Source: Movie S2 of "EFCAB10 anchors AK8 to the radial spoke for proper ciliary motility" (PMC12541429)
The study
The authors make Efcab10 knockout mice and ask what this EF-hand calcium-binding domain protein, whose role in motile cilia was unknown, does in cilia and in the animal.

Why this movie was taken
It is part of the description of cilia in cultured cells. Multiciliated mouse ependymal cells (mEPCs) are grown from newborn mouse brain and made to form cilia by serum withdrawal. They are stained with SiR-tubulin (greyscale, labels microtubules, so cilia appear bright) and imaged live. Left panel: Efcab10+/+ (wild type). Right panel: Efcab10−/− (knockout). One representative cell is shown for each. Coloured dots and lines are added overlays that track individual cilia over time; the paper says five cilia per cell are traced. The colours appear only to tell the tracks apart. Playback is 5 frames per second; the real interval between frames and the scale are not stated, and no clock is printed. The file contains many repeated frames.

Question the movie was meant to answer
How do the cilia move in cells of each genotype, and does the path or pace of movement differ between them?

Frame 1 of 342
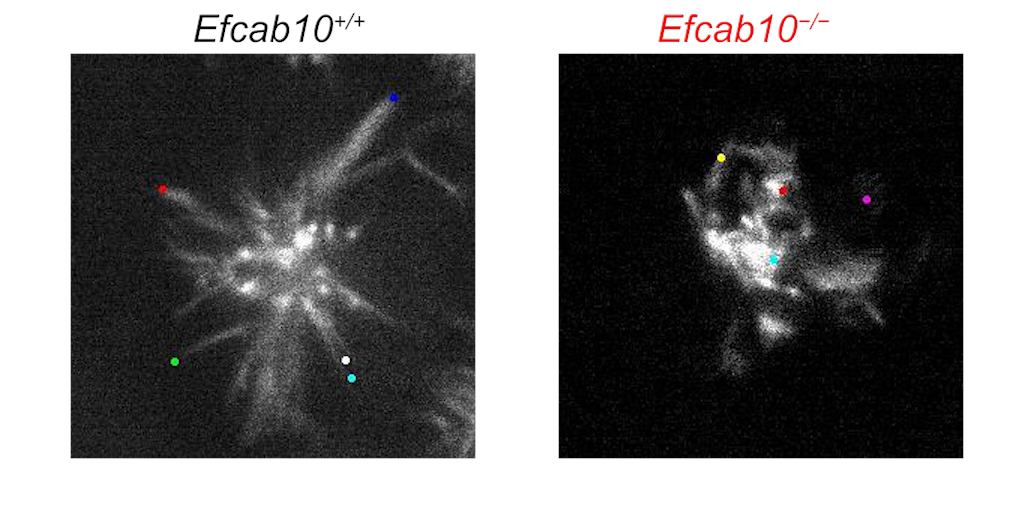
Each multiciliated ependymal cell carries a tuft of motile cilia on its apical surface. In the brain, such cilia push cerebrospinal fluid along the ventricle walls. In motile cilia generally, each shaft contains an axoneme of nine microtubule doublets, usually around a central pair. Rows of dynein arms slide neighbouring doublets past each other using ATP, and structural links turn the sliding into bending. Dynein must switch on and off in a coordinated way along and around the shaft to produce a regular beat, and calcium can tune that control. A calcium-binding-domain protein such as EFCAB10 could plausibly act there, or in building the axoneme; the knockout tests whether the beat's path or pace depends on it.

Both cells have grown cilia, so losing EFCAB10 has not abolished ciliogenesis in this knockout cell. SiR-tubulin shows the wild-type cilia as long, mostly straight shafts splayed around a cluster of bright spots, probably their bases or shafts seen end-on. The knockout's cilia form a more compact, tangled patch with a few outlying shafts. That could reflect beat phase, viewing angle, focus or cell-to-cell variation as easily as genotype. Track markers sit on or near individual cilia, but one frame cannot yet reveal either cell's beating.

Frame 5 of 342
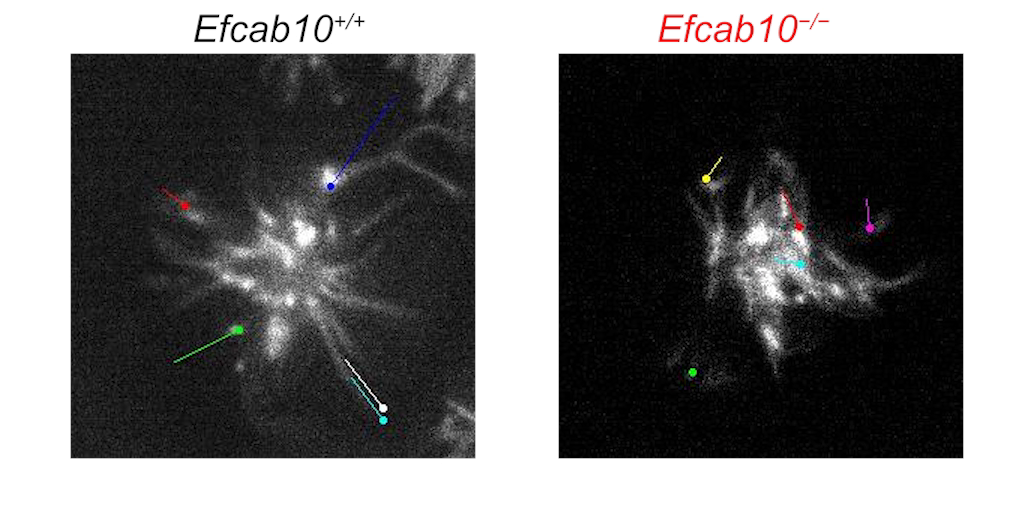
Cilia in both cells are bending actively, so this knockout cell's axonemes can still turn dynein-driven sliding into movement without EFCAB10. In the wild type, the long upper shaft is gone from its outstretched position, and its track leads in to a bright spot near the tuft. The cilium has probably swung toward the viewer, stacking its labelled microtubules along the line of sight, which supports the end-on reading of such spots. Two other tracked cilia also move inward, while the neighbouring lower pair shifts outward together, as expected if adjacent cilia are in similar beat phases.

The knockout tuft has opened into separate shafts, one clearly curved, so its earlier compactness was at least partly a passing posture. Its four continuing tracks are mostly shorter than the wild type's; a fifth has just begun. That hints at slower or smaller strokes, but the unstated scale and timing, differing phases and so few steps leave the beat's path and pace unresolved.

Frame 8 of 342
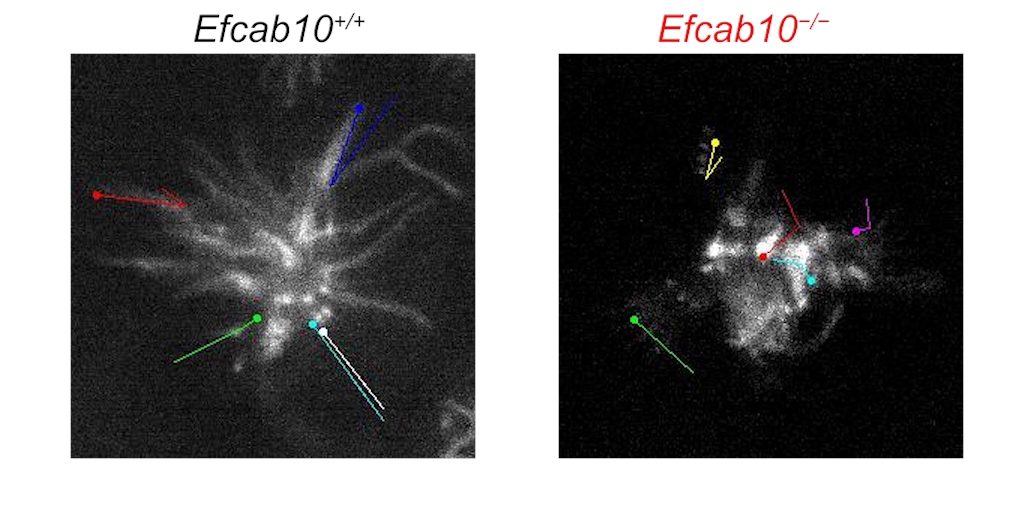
The wild-type cilia are reversing their strokes close to the line they came along, as expected when dynein activity switches between opposite sides of the axoneme to give a roughly planar beat. The long upper cilium, which had swung in to a bright spot, lies extended again, and the neighbouring lower pair has returned together toward the tuft, still in similar phase. The left cilium has swung outward again.

In the knockout, three tracked cilia turn sideways instead, all in the same rotational sense, while a fourth nearly doubles back. This could be the start of looping, rotational movement. In other motile cilia, loss of the central pair can give such a beat, but these few points in projection do not show that here, and sparse sampling could cut corners. The fifth cilium's long, straight step rivals wild-type ones, which weakens my earlier hint of smaller or slower strokes. Beat pace remains unresolved.

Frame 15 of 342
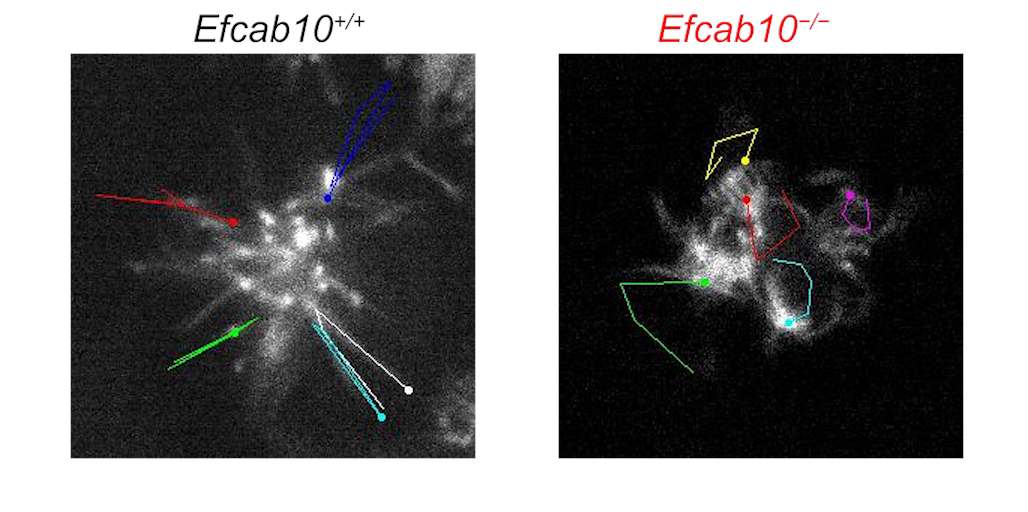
The knockout cilia now look rotational, which strengthens the earlier suspicion. All five tracked cilia curve the same way, clockwise as displayed, and the small right-hand one has almost closed a loop. The cilium that seemed to double back and the one that made a long straight step have both joined this turning, so neither was a to-and-fro stroke. Dynein activity is probably passing around the ring of doublets instead of switching between opposite sides. A faulty or missing central pair could do this, but SiR-tubulin at this resolution cannot show it.

The wild-type cilia keep retracing narrow paths. The long upper cilium has extended and swung in again, and the lower pair has lingered near the tuft, then moved out together, diverging slightly.

The upper wild-type cilium has made about one and a half cycles while the knockout cilia manage at most about one loop. That hints at a slower pace, but only if both panels share the same real frame interval.

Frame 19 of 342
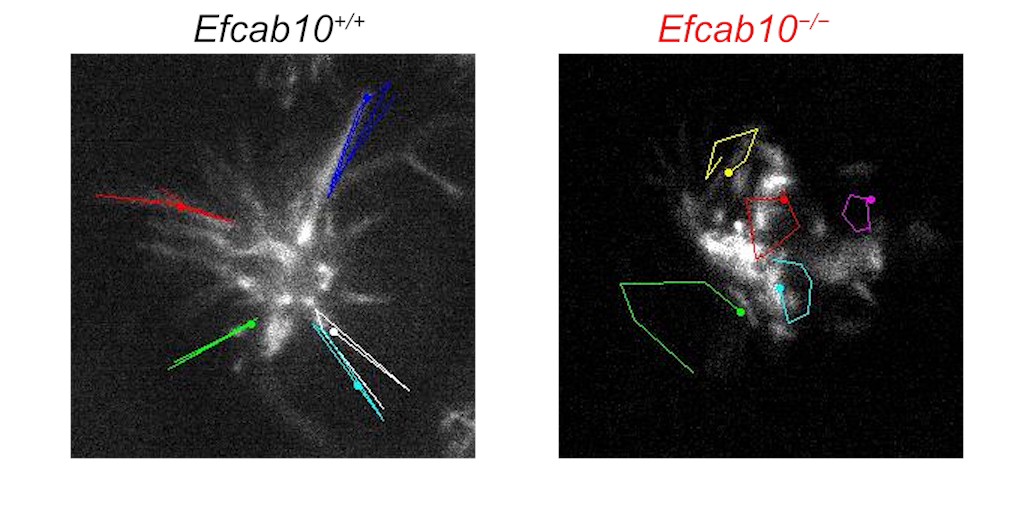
The knockout cilia are completing a circuit instead of reversing, which makes a rotational beat the best reading for this cell. The central cilium and the small right-hand one have come back close to their starting points by a different route, and the lower one is nearly there, all still turning clockwise as displayed. The top cilium curls round too, while the large left-hand arc bends the same way but stays open. The right-hand loop is the least secure, because little tubulin signal lies under its marker now.

The wild-type axonemes keep switching between opposing bends. The upper cilium is outstretched again as a long shaft close to its old line, the left one swings outward, and the lower pair returns together, one lagging.

The upper wild-type cilium has now made about two cycles to roughly one knockout loop, strengthening the hint of a slower beat if the panels share an interval. Circling probably moves fluid less directionally, but no flow is measured here.

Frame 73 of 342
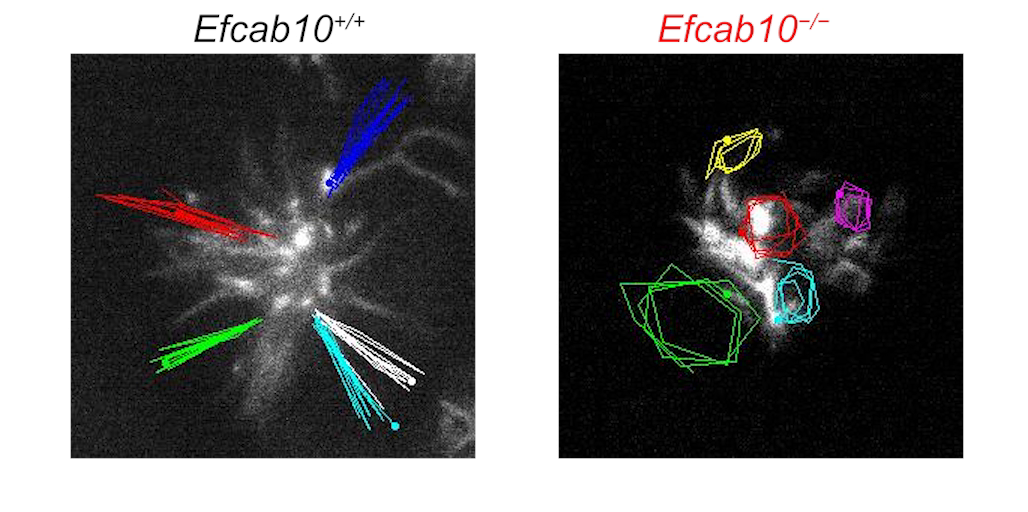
The two beat patterns persist over many cycles, so they are stable ways of running the axoneme and not passing postures. Each wild-type track has become a narrow fan of retraced strokes, consistent with dynein activity repeatedly switching sides. The fans radiate from the tuft instead of sharing one axis, so edge-on viewing is unlikely to have made all five look planar. It also suggests poor alignment of this cell's cilia, perhaps because culture lacks the flow that helps orient them in the brain.

All five knockout cilia retrace closed, clockwise loops around nearly fixed centres. The large left-hand arc has now closed, and tubulin signal recurs within the right-hand loop, making it more secure. Loss of EFCAB10 thus leaves a repeatable rhythm but changes its form, probably by disturbing how dynein activity is confined to opposing doublets.

The upper wild-type cilium has now made about seven cycles to four large knockout loops, a little under two to one; a slower beat remains conditional on matched intervals and adequate sampling.

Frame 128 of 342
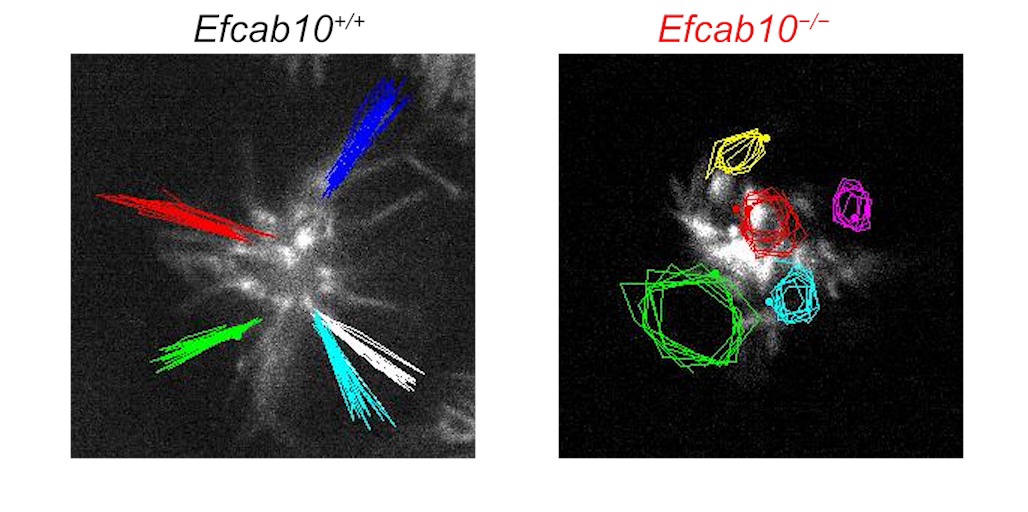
Both axonemes are holding their own beat pattern cycle after cycle. The wild-type fans have filled in without widening, so the cilia keep reversing along the same lines, as stable bases and regular side-to-side switching of dynein would predict.

The five knockout cilia still circle clockwise around nearly fixed centres, but from different points on their loops: the large left one is near its top while the right-hand one is near its bottom. Their relative phases have also shifted since the last note. This argues against the tuft or cell turning as a whole, and suggests that each axoneme generates its own rotation with only loose coupling through the fluid. The top loop is elongated and crossed by chords, so its rotation is less even, or sparsely sampled.

The upper wild-type cilium still swings in a little under twice per knockout loop. Only about three distinct images fall in each of its cycles and five or six in each knockout loop, so the ratio rests on coarse sampling.

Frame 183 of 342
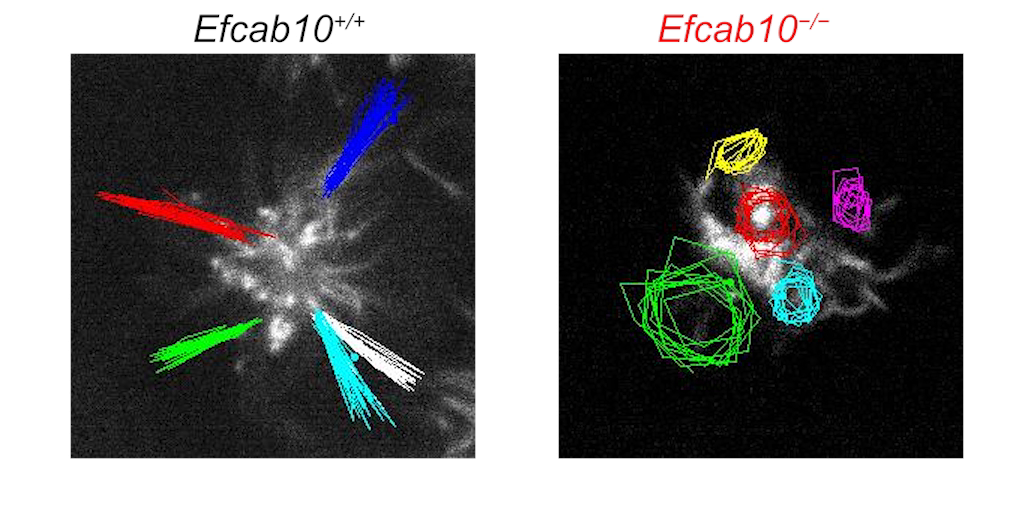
Each genotype keeps its beat form, but the knockout's rotation now looks less uniform in size. The large left-hand cilium has swept one loop well beyond its usual circle and others inside it, and the right-hand one has made a wide excursion before rejoining its small loop. Both still turned clockwise around much the same centres, so the bend probably travels around the axoneme in a fixed order while its amplitude varies. Tracking error could contribute, especially for the faint right-hand cilium.

The wild-type strokes stay within their established fans. Bright spots on the lower side of this tuft recur as a group, alternating with splayed shafts, which supports reading many of them as cilia seen end-on rather than bases, and suggests that these untracked neighbours beat partly in step with each other. The group keeps the upper tracked cilium's pace but not its timing: it draws in while that cilium is extended and splays as that cilium swings in. Cilia on opposite sides of the tuft therefore sweep roughly the same way across the cell. The rhythm repeats nearly twice during one large knockout loop, supporting the slower-beat estimate, still conditional on matched frame intervals.

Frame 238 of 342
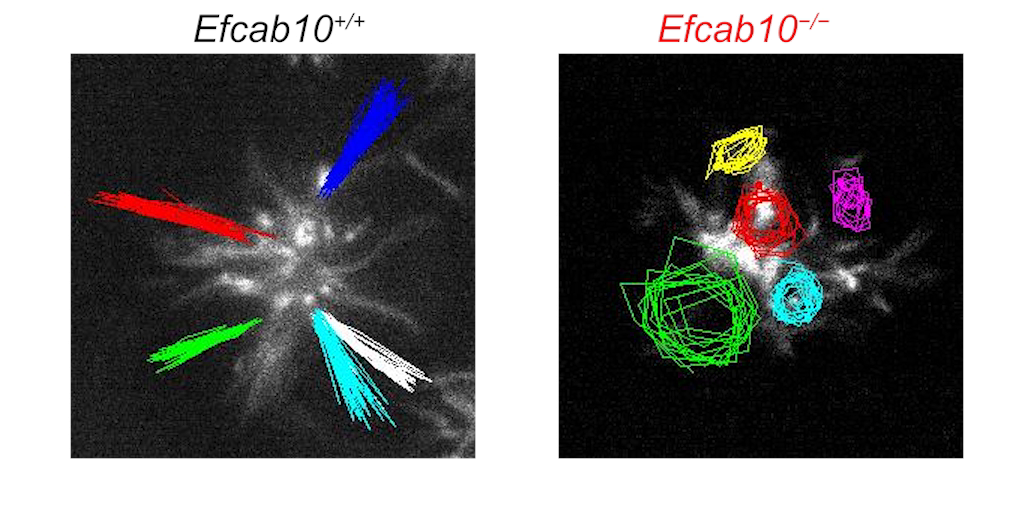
Neither axoneme has changed its way of beating, so side-to-side switching in the wild type and rotation in the knockout both look like steady states, with no sign of flagging motility. The wild-type fans have thickened, with the left and lower right strokes reaching only slightly farther out. The knockout cilia still circle clockwise around the same centres. The large left-hand cilium has not repeated its wide excursion and sometimes cuts inside its usual circle, while the right-hand one has once more risen almost as far as before and rejoined its loop. Amplitude therefore wavers from cycle to cycle (or the tracking does) without a growing instability.

The knockout's untracked cilia also move rhythmically: the tuft's bright patch disperses and re-forms, and the spot in the central loop vanishes and returns, about once per large loop. This refines my "loose coupling": the cilia probably share a pace while holding different phases, through fluid coupling or similar intrinsic rates. The upper wild-type cilium swings in nearly twice per such cycle, supporting a slower knockout beat if frame intervals match.

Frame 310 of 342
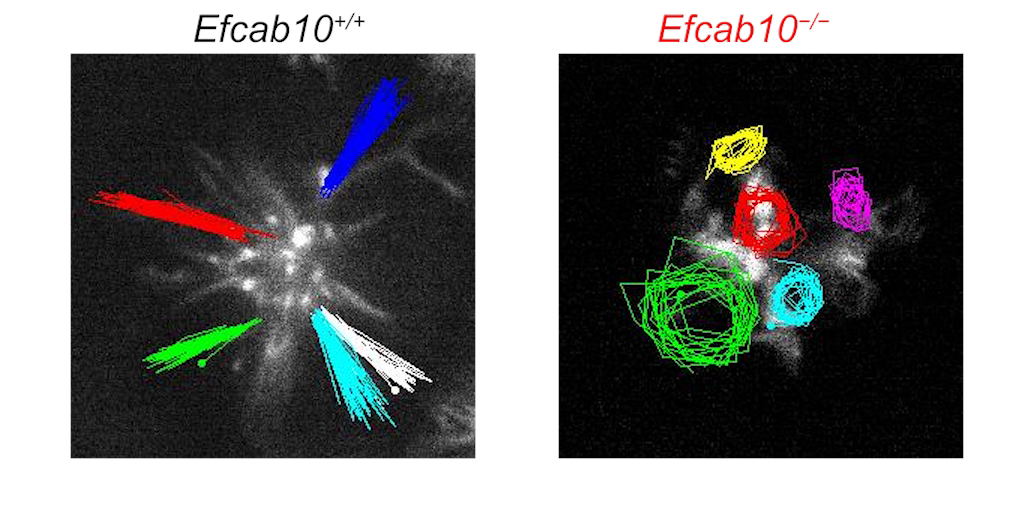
Both beat patterns are steady: the wild-type cilia still fill narrow fans, and the knockout cilia still circle around the same centres. The left-hand loop has gained another inner pass but no new wide one, so its amplitude varies without growing. The larger knockout loops are still relatively open in the middle, as expected if each shaft sweeps around a cone. A reversing cilium would keep crossing that space. The top loop remains elongated, perhaps a tilted cone.

Sustained circling argues against wholesale loss of dynein arms, which in other cilia usually leaves shafts immotile or barely moving. A fault in the central pair, the radial spokes or their signalling would fit better, because these help confine dynein activity to a beat plane; the movie cannot identify EFCAB10's site.

The bright spot in the central knockout loop still fades and returns once per cycle, so the rhythm is intact. Path is the secure difference in these two cells; pace still depends on matched frame intervals.

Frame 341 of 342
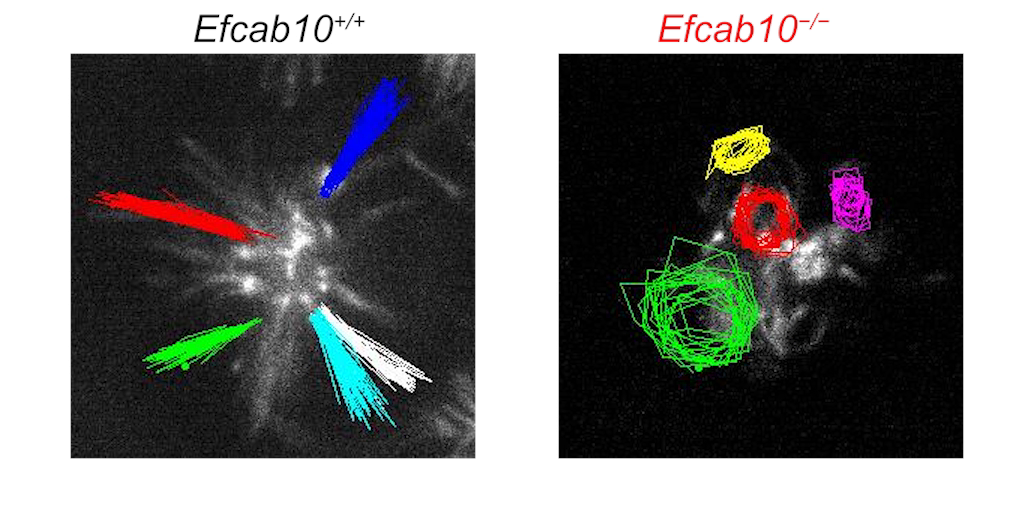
Both axonemes end the movie in the beat form they began with. The knockout's large left-hand cilium is still circling clockwise, passing from the top of its loop down the right side to the bottom. The lower loop's overlay has ended, which reflects tracking and not loss of a cilium: curved tubulin-labelled shafts remain there. Their bowed shape, visible without relying on the track, fits bends that travel around the axoneme.

The wild-type tracks stay within the same narrow fans. Untracked cilia below this tuft contract to a bright spot and splay out again three times, at the upper tracked cilium's pace but opposite to it: they draw in while it is extended. Over the same stretch the central knockout spot dims, brightens and dims again, about one and a half cycles. This supports a ratio a little under two, and so a slower knockout beat if frame intervals match.

In this cell, then, EFCAB10 is dispensable for motility and rhythm, but probably needed to keep dynein switching within a plane. One cell per genotype cannot establish how general this is.

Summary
Motile cilia bend when dyneins slide the axoneme's microtubule doublets, and the beat's shape depends on which doublets are active when. Both ependymal cells carry SiR-tubulin-labelled cilia that move throughout, so this knockout cell still builds cilia and powers their dynein.

By frames 8–19, wild-type cilia reversed along narrow paths, consistent with activity switching between opposite sides of the axoneme. Knockout cilia turned clockwise as displayed and came around by a different route, as if activity passed around the doublet ring. By frame 73, wild-type tracks were narrow fans and all five knockout tracks were loops around nearly fixed centres. Both forms lasted to frame 341. Occasional wide loops, near frames 145 and 170, did not grow.

Tubulin signal in the knockout tuft returns about every 18 file frames, and in the right-hand loop about every 19–20, so its rhythm was steady. EFCAB10 probably helps confine dynein activity to a beat plane; its location and partners were not shown. Loss of the central pair also gives a rotatory beat in cultured mouse ependymal cells, but at similar frequency [PMC8490363], so any slowing here may need a further explanation.

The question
The movie answers the path question clearly for these two cells and the pace question only partly. Wild-type cilia swing back and forth, while knockout cilia circle; frames 15–19 show this emerging and frames 73, 238 and 341 show it persisting. Tubulin signal throughout the movie repeats about every 10 file frames in the wild-type cell and 18 in the knockout. The knockout therefore appears about 1.8 times slower, if both panels share a real interval. Sparse sampling, about three distinct images per wild-type cycle and five to six per knockout loop, could alias faster beats. One cell per genotype cannot establish generality.

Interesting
1. All five knockout cilia circle in the same sense. This could expose a built-in handedness of the axoneme that planar control normally hides. The shared direction is clear in this cell, but undersampling could reverse its apparent sense. In mice lacking the radial-spoke protein Rsph4a, tracheal cilia rotate clockwise but some oviduct cilia anticlockwise [PMC7147805], so handedness may depend on tissue. High-speed imaging of many cells with known orientation, plus electron tomography of the central pair and radial spokes, would test it.

2. Knockout cilia seem to share nearly the same pace at different phases. Some parts of the tuft hold their relative phase through the movie, while others, especially on the right, drift. Weak fluid coupling or closely matched intrinsic rates could explain this; I am moderately sure of the pattern, not its cause. Cells with few cilia, altered viscosity, or demembranated axonemes reactivated with ATP, with and without calcium, could separate these explanations.

3. Wild-type strokes radiate from the tuft instead of sharing an axis. Basal bodies may be poorly aligned without cerebrospinal-fluid flow, or the tuft may simply be splayed. Lower cilia draw in while the upper tracked cilium is extended, so opposite sides sweep roughly the same way across the cell, which hints at some shared direction. The radial pattern is clear in this cell; its cause is a guess. Basal-foot staining and bead tracking, before and after applied flow in both genotypes, would separate alignment from beat form.

